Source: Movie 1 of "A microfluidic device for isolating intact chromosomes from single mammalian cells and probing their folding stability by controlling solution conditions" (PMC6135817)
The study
The authors build a PDMS microfluidic device, with main channels and side micropockets, for working on chromosomes of single mouse cells under a microscope while the surrounding solution is changed. They compare differentiated cells (mouse embryonic fibroblasts, MEFs) with embryonic stem cells.

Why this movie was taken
It shows an early step of the procedure on one MEF in a micropocket. The MEFs come from a Methyl RO mouse (MBD-RFP, which binds methylated DNA; not the signal shown here). They were treated with demecolcine to arrest them in M phase, then with latrunculin A and Hoechst 33342, and put in isotonic sorbitol. Hypotonic solution (Hoechst 33342 and DTT) was then introduced into the main channel; its solutes exchange with the micropocket by diffusion. The movie starts about 2 min after this. Single grey panel: phase contrast first, then fluorescence of the DNA stain Hoechst 33342 for about the last 8 s of the movie. Played at 2× speed; 100× objective; room temperature. No clock or scale bar; mammalian cells are given as about 20–30 µm across.

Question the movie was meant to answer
What happens to the cell and its DNA after the solution outside is made hypotonic?

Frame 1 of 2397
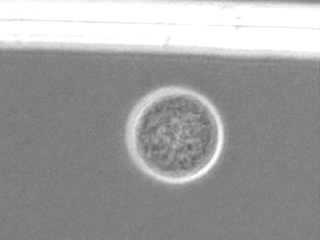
This is a single mouse embryonic fibroblast, drug-treated so that little but its plasma membrane should hold its contents in. Demecolcine removes the spindle microtubules, so the cell should be held in M phase with condensed chromosomes free in the cytoplasm and no nuclear envelope. Latrunculin A sequesters actin monomers and dismantles the cortex that normally stiffens the surface and resists swelling. The membrane passes water much faster than sorbitol or the cell's own ions and proteins, so volume follows the osmotic difference. As sorbitol diffuses out of the micropocket, water should enter. The movie tests how far the cell can swell, using spare membrane and any ion release, before the membrane fails, and what then becomes of the DNA.

About 2 min after the exchange began, the cell is still intact: it is nearly a perfect sphere with no blebs, and its continuous phase halo shows that it keeps dense contents separate from the thinner solution beside what is probably the pocket wall. Organelles and other dense material fill the interior with coarse grains. No nuclear outline stands out, which fits M phase, but phase contrast cannot single out the chromosomes here. Swelling may already have begun; one frame cannot tell.

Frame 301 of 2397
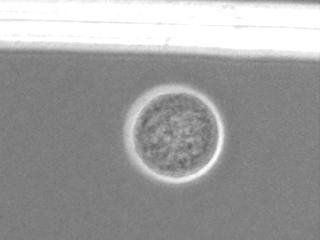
The cell is taking up water and swelling slowly while its membrane stays intact. It remains round and becomes about 2% wider, at an even pace with no jump. If it is close to a sphere, that is roughly 5–7% more volume. The gradual, even pace fits sorbitol leaving the pocket by diffusion, with water following the growing osmotic difference.

A sphere has no slack in its shape, so this growth needs about 3–5% more surface. In other work, a lipid bilayer ruptures when its area is stretched by only about 3% (PMC2788708), so the membrane is probably unfolding microscopic wrinkles and folds, which a dismantled actin cortex would no longer hold in place. No bleb or gap appears, so nothing points to a local weak spot yet.

The grains keep broadly the same arrangement with small shifts, so the contents have not been stirred or expelled. One side of the cell advances while the opposite edge hardly moves, perhaps because of contact or slight drift. Chromosomes still cannot be singled out.

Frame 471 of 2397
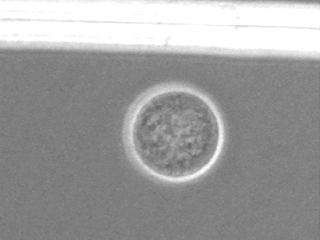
The cell keeps taking up water, slowly, and its membrane still holds. It is about 1% wider than at the previous note, or roughly 3–4% more volume if it stays spherical. The growth is small but continuous, and the wall-side edge and one flank creep outward in the same direction as before, while the opposite edges stay put. The pace matches the earlier one, with no plateau that would show volume regulation keeping up. Sorbitol leaving the pocket is probably still the slow step, with water following almost in balance.

The rim stays smooth and unbroken, so the membrane is still finding area, probably from folds, without blebbing. The grains keep roughly their arrangement but look slightly paler and softer. Dilution of the cytoplasm would lower the phase contrast this way, though a small focus change could do the same. The DNA's state remains hidden.

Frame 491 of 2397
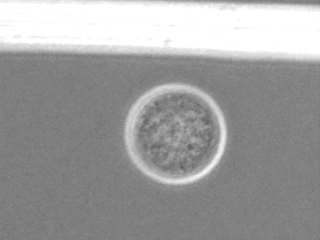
The cell shows no measurable response over this short interval: its membrane still holds a smooth, round body, with no bleb, gap or outflow of contents. The rim's broader look and the finer, darker grains come mainly from refocusing, because the pocket wall changes its appearance at the same moment. The halo's outer limits end close to where they began, so there is no sign of a burst of water entry or sudden stretching of the membrane. Slow swelling is probably continuing, but a change this small would be hidden by the focus shift.

The new focal plane shows small dense granules, probably organelles such as mitochondria or lysosomes, still spread through the interior, with no nuclear outline. That agrees with M-phase cytoplasm kept inside an intact membrane, but does not reveal the chromosomes. Because focus alone alters the grains this much, the paler grains of the previous note are weak evidence for dilution. The widening stands, because it built up steadily before the focus changed.

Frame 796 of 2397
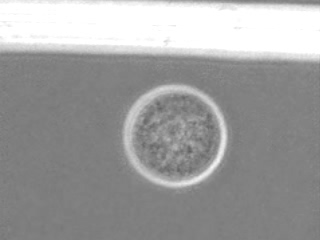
The cell keeps swelling slowly behind an intact membrane, becoming about 1.5% wider, or about 4–5% larger in volume if it stays spherical. The growth is small but accumulates evenly in one direction while focus is fairly steady, as expected if water is still entering. There is no shrinkage that would reveal effective volume recovery. The smooth rim, still without blebs, suggests that the surface is supplying area evenly, probably from remaining folds, rather than giving way at one spot.

The whole cell also shifts slightly away from the pocket wall, so it is not firmly attached; drift now explains the earlier one-sided edge movement better than contact does.

Inside, the grains gradually change neighbours while remaining spread throughout. Thermal motion in a cytoplasm lacking microtubules and much of its actin could do this, and dilution may help, but slight rotation of the cell is also possible. The chromosomes remain unresolved, and nothing visibly leaves the cell.

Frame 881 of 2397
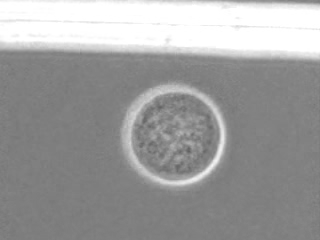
The cell goes on swelling at the same slow pace, and its membrane still encloses a smooth, round body with no bleb, gap or escaping material. Before focus changes at the end, it widens by about half a percent, or 1–2% in volume if it stays spherical. That is very small, but it continues the earlier trend, so there is no plateau and no volume recovery.

The grains keep nearly the same arrangement for most of the interval, so the cytoplasm is not flowing or being vigorously stirred. The organelles are probably still crowded enough to hold one another in place, even without microtubules and with little actin.

The sharper inner rim, broader halo on one flank and new granule pattern appear abruptly at the end, together with a change in the pocket wall, so they reflect refocusing rather than a membrane or cytoplasmic response. This plane shows small rounded granules, probably vesicles or mitochondria, but still neither a nuclear outline nor recognisable chromosomes.

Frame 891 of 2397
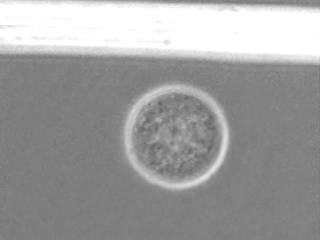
The cell shows no measurable swelling or rupture over this brief interval. Its membrane still encloses a smooth sphere of the same width within error, with no bleb, gap or escaping material. Its displacement is not evidence of cell movement, because the pocket wall shifts in a similar direction as the focus changes. The softer, more even rim is also a focus effect, so it says nothing about membrane tension.

The new plane does give a different view of the cytoplasm: fine granules lie mostly in an outer zone around a paler, smoother centre. The organelles may be partly excluded from that central region by clustered chromosomes, as happens in other mitotic cells, where chromosomes and organelles often occupy separate zones. This is only a guess, since a different optical section through a sphere could look similar, and the centre has no sharp boundary that would mark a nuclear envelope. Phase contrast cannot identify the DNA; Hoechst fluorescence would be needed to test this.

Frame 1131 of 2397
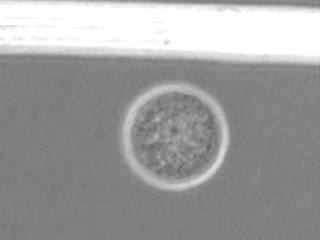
The cell is still taking on a little water behind an intact membrane. It ends about 1% wider, or roughly 3–4% larger in volume if spherical. Once focus has settled, the halo's inner and outer edges advance together, so this is not simply a focus drift. The growth is gradual, with no burst or shrinkage, so any ion loss has not visibly reversed the swelling. The smooth rim shows no bleb or local tear, so the membrane is probably still drawing on spare folds.

The cytoplasm holds its internal order: a small dense spot near the centre and several paler grains beside it keep their relative places while finer grains shimmer around them. The cell therefore is not rotating much, and its organelles are probably jostling within crowded surroundings rather than flowing freely.

The smooth centre noted before soon looks grainy, which weakens my guess that clustered chromosomes exclude organelles there. Phase contrast cannot tell whether the dense spot contains DNA.

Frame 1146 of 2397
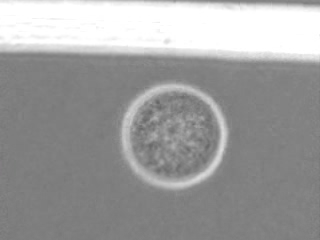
The cell shows no measurable response over this brief interval: its membrane still encloses a smooth sphere with no bleb, gap or escaping contents. The halo narrows and its outer edge draws in by about 1%, but the pocket wall shifts and changes its edge at the same time, so this is refocusing and not water loss or volume recovery. The halo's inner edge moves much less, as expected if only focus changed.

The dense spot near the cell's centre fades and blurs in place as the focus changes, while the paler grains around it keep roughly their positions. It is therefore probably a small body at one depth, such as a granule or vesicle, rather than something that has dissolved or dispersed. The organelles remain spread through the cytoplasm, and the chromosomes remain unidentified.

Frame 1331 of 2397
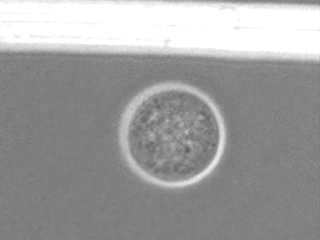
The cell is still swelling at an even, slow pace, and its membrane still holds. Once an early refocus has passed, it widens by 0.6–1%, about 2–3% in volume if spherical. That is close to the rate in earlier stretches of steady focus. Nothing therefore shows that water entry is approaching balance, or that ion loss or rising membrane tension has begun to oppose it. The uneven halo is smooth and changes with focus, so it is not evidence of a bleb or thinning membrane.

Inside, the coarse clusters of dense grains along the wall-side flank keep their places while finer grains shimmer and rearrange, so the contents remain crowded and are not flowing. A small rounded body near the centre stays visible through most of the interval, then becomes hard to distinguish as bright specks appear nearby; organelles moving in depth could explain this. Nothing escapes, and the DNA remains hidden.

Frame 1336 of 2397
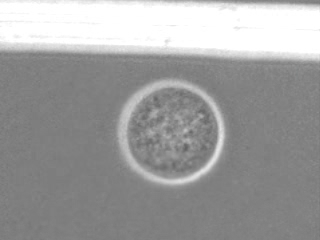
The cell moves as a whole by about 2% of its width, mostly toward the pocket wall, but neither swells nor bursts measurably. Its membrane still encloses a smooth sphere of the same width within error, with no bleb, gap or escaping contents.

The dense spot below the centre and the coarse grains near the wall-side flank travel with the rim and keep their arrangement, so the cell is carried along without obvious rotation or internal flow. The wall hardly shifts, which favours an unattached cell nudged by weak fluid movement in the pocket, although the slightly softer rim and wall detail show that refocusing may contribute. A leak pushing the cell would be another cause, but nothing supports it.

A bright speck near the centre dims while the denser grains beside it persist, so it probably lies at another depth. The DNA remains hidden, and so short an interval cannot tell whether water entry has stopped.

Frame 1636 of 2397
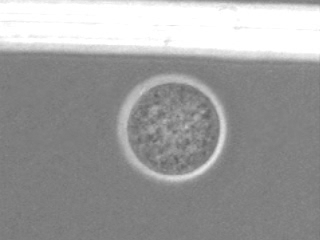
The cell is still gaining water slowly, and its membrane holds. It becomes about 1.5% wider, roughly 4–5% more volume if it stays spherical, and the creep outward continues to the end at the same pace as before. The rim remains smooth, with no bleb or outflow, so the surface is probably still supplying area evenly.

The whole cell drifts toward the pocket wall by about 4% of its width, faster at first, while the wall stays put. This strengthens the case for an unattached cell carried by weak fluid movement; a leak would be another cause, but none is visible.

Inside, several coarse grains and a bright speck near the centre keep their places after refocusing, so the contents remain crowded. Small pale, rounded patches become clearer on one side. They may be vesicles or mitochondria swelling as the cytosol dilutes, but movement in depth could also reveal them. The chromosomes remain hidden.

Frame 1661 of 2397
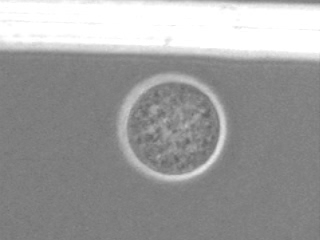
The cell does not measurably swell, leak or burst over this short interval. Its membrane still encloses a smooth sphere of the same width within error, but at the earlier pace the expected widening would be only about 0.1%, so slow water entry could continue unseen. The cell and pocket wall shift together by about 1%, leaving the gap between them unchanged, so this is movement of the view or focus, and the cell's drift toward the wall is not detectable here.

The pale, rounded patch on the wall-side flank persists without clearly enlarging, while the coarse dense grains keep their neighbours. The patch is therefore a lasting feature of the cytoplasm, possibly a vesicle or a cluster of organelles, but nothing here shows that it is swelling. A bright speck near the centre dims late and fine grains flicker around it, consistent with small organelles jostling in depth within crowded contents. The chromosomes remain hidden.

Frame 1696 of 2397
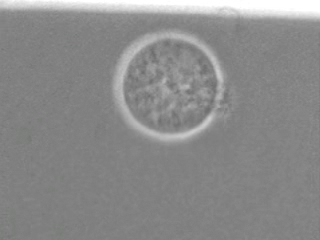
The plasma membrane now fails at one place, and cytoplasm begins to escape. A small notch first interrupts the rim on one flank, slightly on the side away from the pocket wall; it widens into a gap, and dark granular material then spreads just outside it. The membrane has probably used up its spare folds, so continued water entry raised tension until a weak point tore. With the actin cortex dismantled, little would limit the tear or help close it. The swelling thus ends in lysis and never settled into a safe balance.

The rest of the cell stays round and does not shrink; if anything it looks 1–2% wider, so only a little volume has left so far. Internal pressure probably drives this first outflow, and the grains beside the gap and across the interior begin to rearrange, which suggests that the crowded contents are loosening. The cell and wall shift together, so that movement is of the view, not recoil from the leak. Whether the escaping material includes DNA cannot be told without Hoechst fluorescence.

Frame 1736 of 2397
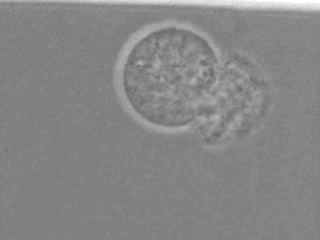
The tear opens into a wide breach and the cell pours out its contents. The rim is now lost over roughly a quarter of its circumference, though overlying material may hide some of it. Granular cytoplasm forms a lobed mass about half a cell diameter beyond the former edge. Its front advances fastest at first, then slows while the mass broadens along the flank, as expected if tension released quickly and slower spreading followed. The clumps stay together, so organelles are probably still held in a loose gel rather than dispersing freely. A membrane bleb is less likely, because no smooth envelope surrounds the mass.

The remaining body stays round and does not shrink; its unbroken side even looks 2–3% wider, although the fading halo could shift the apparent edge that much. Squeezing by a taut membrane therefore cannot be the whole explanation: incoming water probably replaces lost volume and swells the released gel. Inside, coarse grains rearrange and the texture near the breach becomes paler and streaky, consistent with outward flow and dilution. The fading rim also suggests less optical density, though focus may contribute. Chromosomes remain unidentified, inside or out.

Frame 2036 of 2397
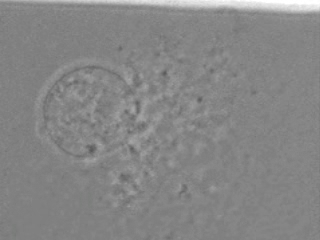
The ruptured cell is emptying and leaving a membrane ghost. The released cytoplasm spreads quickly at first, then creeps, reaching about one cell diameter beyond the breach. Its lobed front breaks into separate grains and small clumps as the material dilutes. Some dark grains hold their relative positions late on, so part of it may still be loosely linked.

The membrane does not reseal or collapse. It keeps a round arc of nearly the same width, while its halo fades and the interior becomes almost as pale as the solution. Soluble proteins have probably diffused out and medium has entered, leaving coarse organelles and any larger structures behind; focus changes may add to the fading.

The body moves away from the wall and partly opposite the outflow, fastest early on, consistent with recoil or fluid drift. A later sideways jump carries body and debris together, probably a stage shift. Dark rods and clumps near the breach could be chromosomes, but phase contrast cannot distinguish them from organelles.

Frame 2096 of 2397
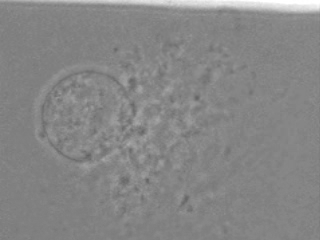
The emptied cell is now a persistent membrane ghost, and the outflow has largely run down. The far grains of the released cytoplasm hardly advance, while a pair of dark grains on the side farthest from the wall moves outward by about a tenth of a cell width. Pressure has therefore probably been spent, leaving weak fluid drift, diffusion and loosening of the remaining gel. The ghost moves slightly away from the wall and keeps its width, so the membrane, without its cortex, is neither contracting nor collapsing.

The rim on the breach flank gradually becomes visible over a longer arc, perhaps because debris clears or the ghost rotates; this does not show resealing, since granular material still spans the remaining gap. One dark rod beside the breach now lines up with this rim, so it is probably torn membrane edge rather than the chromosome I suggested. The dense clump inside the opposite end of the gap thins, possibly by dispersing or leaving focus. The DNA remains unidentified.

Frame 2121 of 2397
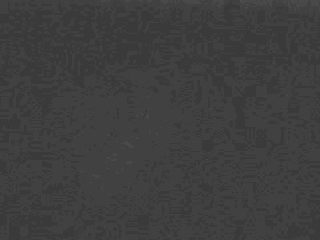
The ruptured cell shows no resolvable new response here, because the transmitted light is being turned down, presumably ahead of Hoechst imaging. While its outline can still be followed, the ghost keeps its round shape and width, and the dark grains of the released cytoplasm keep their places. The later loss of rim and grains is therefore loss of illumination and not dissolution of the membrane or organelles.

What remains is a faint, broad glow over the breach side of the ghost and the nearby outflow, with a few slightly brighter patches strung along it. Several patches sit where bright debris was in phase contrast, so they are probably leftover phase light. The broad glow is different: it also covers ground beside the ghost that looked almost empty before, and it leaves out debris farther along the outflow. It is therefore probably the first weak Hoechst signal, from DNA at the tear and outside it. It appears while the pocket wall is still faintly visible in its old place, so the view has not moved. Compression blurs the shapes, so condensation cannot be judged.

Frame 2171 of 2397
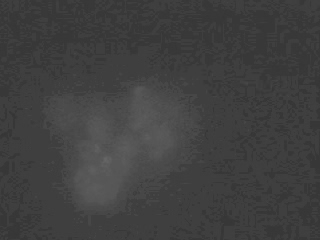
The ruptured cell's DNA can now be seen: Hoechst shows that it has stayed together as a group of adjoining lobes instead of scattering as the soluble cytoplasm did. Its rapid appearance reflects the switch to fluorescence, not chromatin release at this moment. Compared with the ghost's last visible outline, most of the signal lies beyond the rim, at the breach and along the flank away from the wall, so most of the DNA has probably come out through the tear. One small lobe and a dim patch overlap the outline and may be inside, or above or below the ghost.

The lobes are hazy and merge, without the crisp, separate rods expected of well-spread chromosomes. In other work, isolated mitotic chromosomes decondense reversibly in low salt (PMC8933507), so loss of salts to the hypotonic solution may be swelling these too, while entanglement or linking material holds them together; defocus and compression could blur compact chromosomes similarly. A few small bright foci may be AT-rich pericentromeric heterochromatin, which Hoechst stains strongly in mouse cells.

The sharper patches noted earlier vanish before this signal rises, while the broad glow persists and grows into it, so the glow was probably DNA.

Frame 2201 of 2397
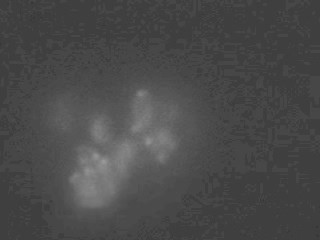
The released DNA holds together as several chromosome clusters, and over this interval they neither spread nor drift clearly. The Hoechst signal brightens and sharpens with every clump in place, so this is probably the image settling after the switch to fluorescence, with some refocusing, rather than chromatin condensing or taking up more dye. A large cluster, a smaller clump, an elongated piece and an oval body can be told apart, with only dim signal or gaps between them. The haziness was therefore weak evidence for swollen chromosomes.

Several bright foci on the large cluster keep their relative positions, and the elongated piece carries one at its tip. Mouse chromosomes have their centromeres near one end (PMC10880262), so these fit AT-rich pericentromeric DNA, though overlapping chromatin could also look brighter. Individual chromosomes remain unresolved; entanglement or residual proteins probably hold them in groups. A faint patch to one side, overlapping the ghost's last outline, is probably DNA at another depth.

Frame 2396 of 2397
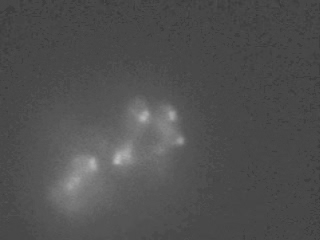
The released DNA still holds together in clusters, but the clusters slowly move apart, and refocusing shows that they are stacked in depth rather than lying in one sheet. At first the large cluster edges outward, away from the ghost and from its nearly stationary neighbours, by about 5–8% of a cell width, while the small clump shifts slightly the other way. Focus then moves quickly to a second plane, where a different set of bodies is sharp along the same overall axis; they blur and come back into focus in the same arrangement. The blur is therefore defocus, not dispersal and recondensation of chromatin. Between the two sharp views of this plane, the bodies at the large cluster's end move outward again by a similar amount, while those at the other end hardly move. Links between groups are therefore probably loose enough for weak flow to pull them apart.

In this plane, several dim bodies carry a compact bright focus at one end or edge, which strengthens the reading of AT-rich pericentromeric DNA on mouse chromosomes. Individual chromosomes still cannot be counted. No long fibres appear and the haze matches out-of-focus light, so hypotonic rupture freed the DNA without visibly unravelling it, probably because chromosomal proteins still hold it compact. Some may remain inside the unseen ghost.

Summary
A mitotically arrested fibroblast with its actin cortex dismantled is held together mainly by its plasma membrane. As sorbitol diffuses out of the micropocket, water enters. From frame 1 to about frame 1660 the cell stayed round and widened by roughly 8–10%, about 25–33% more volume and 17–21% more surface if spherical, probably by using spare membrane folds. The pace was nearly constant, about half a percent of width per 100 frames, with no plateau before rupture. Focus jumps make the total approximate. The membrane tore at one place, first visible at frame 1681. Granular cytoplasm poured out, fast until about frame 1736 and then more slowly, leaving a pale, round ghost by frame 2036. After the switch to fluorescence (clear by frame 2171), Hoechst showed DNA in compact clusters, mostly outside the ghost's last outline and still clustered at frame 2396, although the groups moved slowly apart. If the fluorescent part (about 240 frames, 8 s) implies 30 frames/s, rupture came nearly 2 min of real time into the movie, about 4 min after the hypotonic solution was introduced.

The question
The cell swells slowly, ruptures locally and empties; its DNA remains as coherent clusters, most of it probably outside the cell. The movie answers the first part clearly: steady widening within each stretch of constant focus (for example frames 1–465 and 1157–1661) shows swelling, 1681–1736 the rupture, and 2036 the ghost. It answers the DNA part only partly. Frames 2171–2396 show clustered DNA with bright foci and no visible long fibres, and about three quarters of the signal lies beyond the ghost's last outline. But Hoechst was not imaged before or during rupture, and the membrane cannot be seen in fluorescence. When the DNA left, exactly how much stayed inside, and whether its compaction changed are unknown. One cell without an isotonic control cannot by itself prove the cause, although the sequence fits osmotic lysis.

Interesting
First, the surface grew by about a fifth without blebs before tearing, far beyond the roughly 3% a bilayer tolerates but close to the 24% reported for heart muscle cells before osmotic lysis (PMC2788708). This suggests a membrane reserve in folds or caveolae. Moderately sure, since focus affects width. Test with a membrane dye, tether-force measurements and caveolin-deficient cells; in the heart cells, disrupting caveolae shortened the time to lysis without changing the greatest surface area significantly.

Second, the ghost stayed round and open, neither resealing nor collapsing, despite latrunculin. Residual actin, spectrin or vimentin may support it, or a membrane with no tension may simply keep its shape. The persistence is clear; the cause is a guess. Test by staining these proteins in ghosts, and by adding calcium to see whether resealing depends on it.

Third, DNA clusters stayed together while cytoplasm dispersed, yet they drifted apart slowly as groups, and several bodies carried a bright focus at one end. Similar end foci appear on chromosomes in the paper's embryonic stem cell movies, and mouse centromeres lie near one chromosome end (PMC10880262), so the foci may be pericentromeric DNA. The clusters may be chromosomes held by entanglement or surface proteins. Clustering is fairly sure; the identities are not. Test with the cell's MBD-RFP, centromere probes, and topoisomerase II or protease added through the channel. Salt is worth testing too: the authors report that stem cell chromosomes swelled slightly in detergent without salt but not with 100 mM KCl.

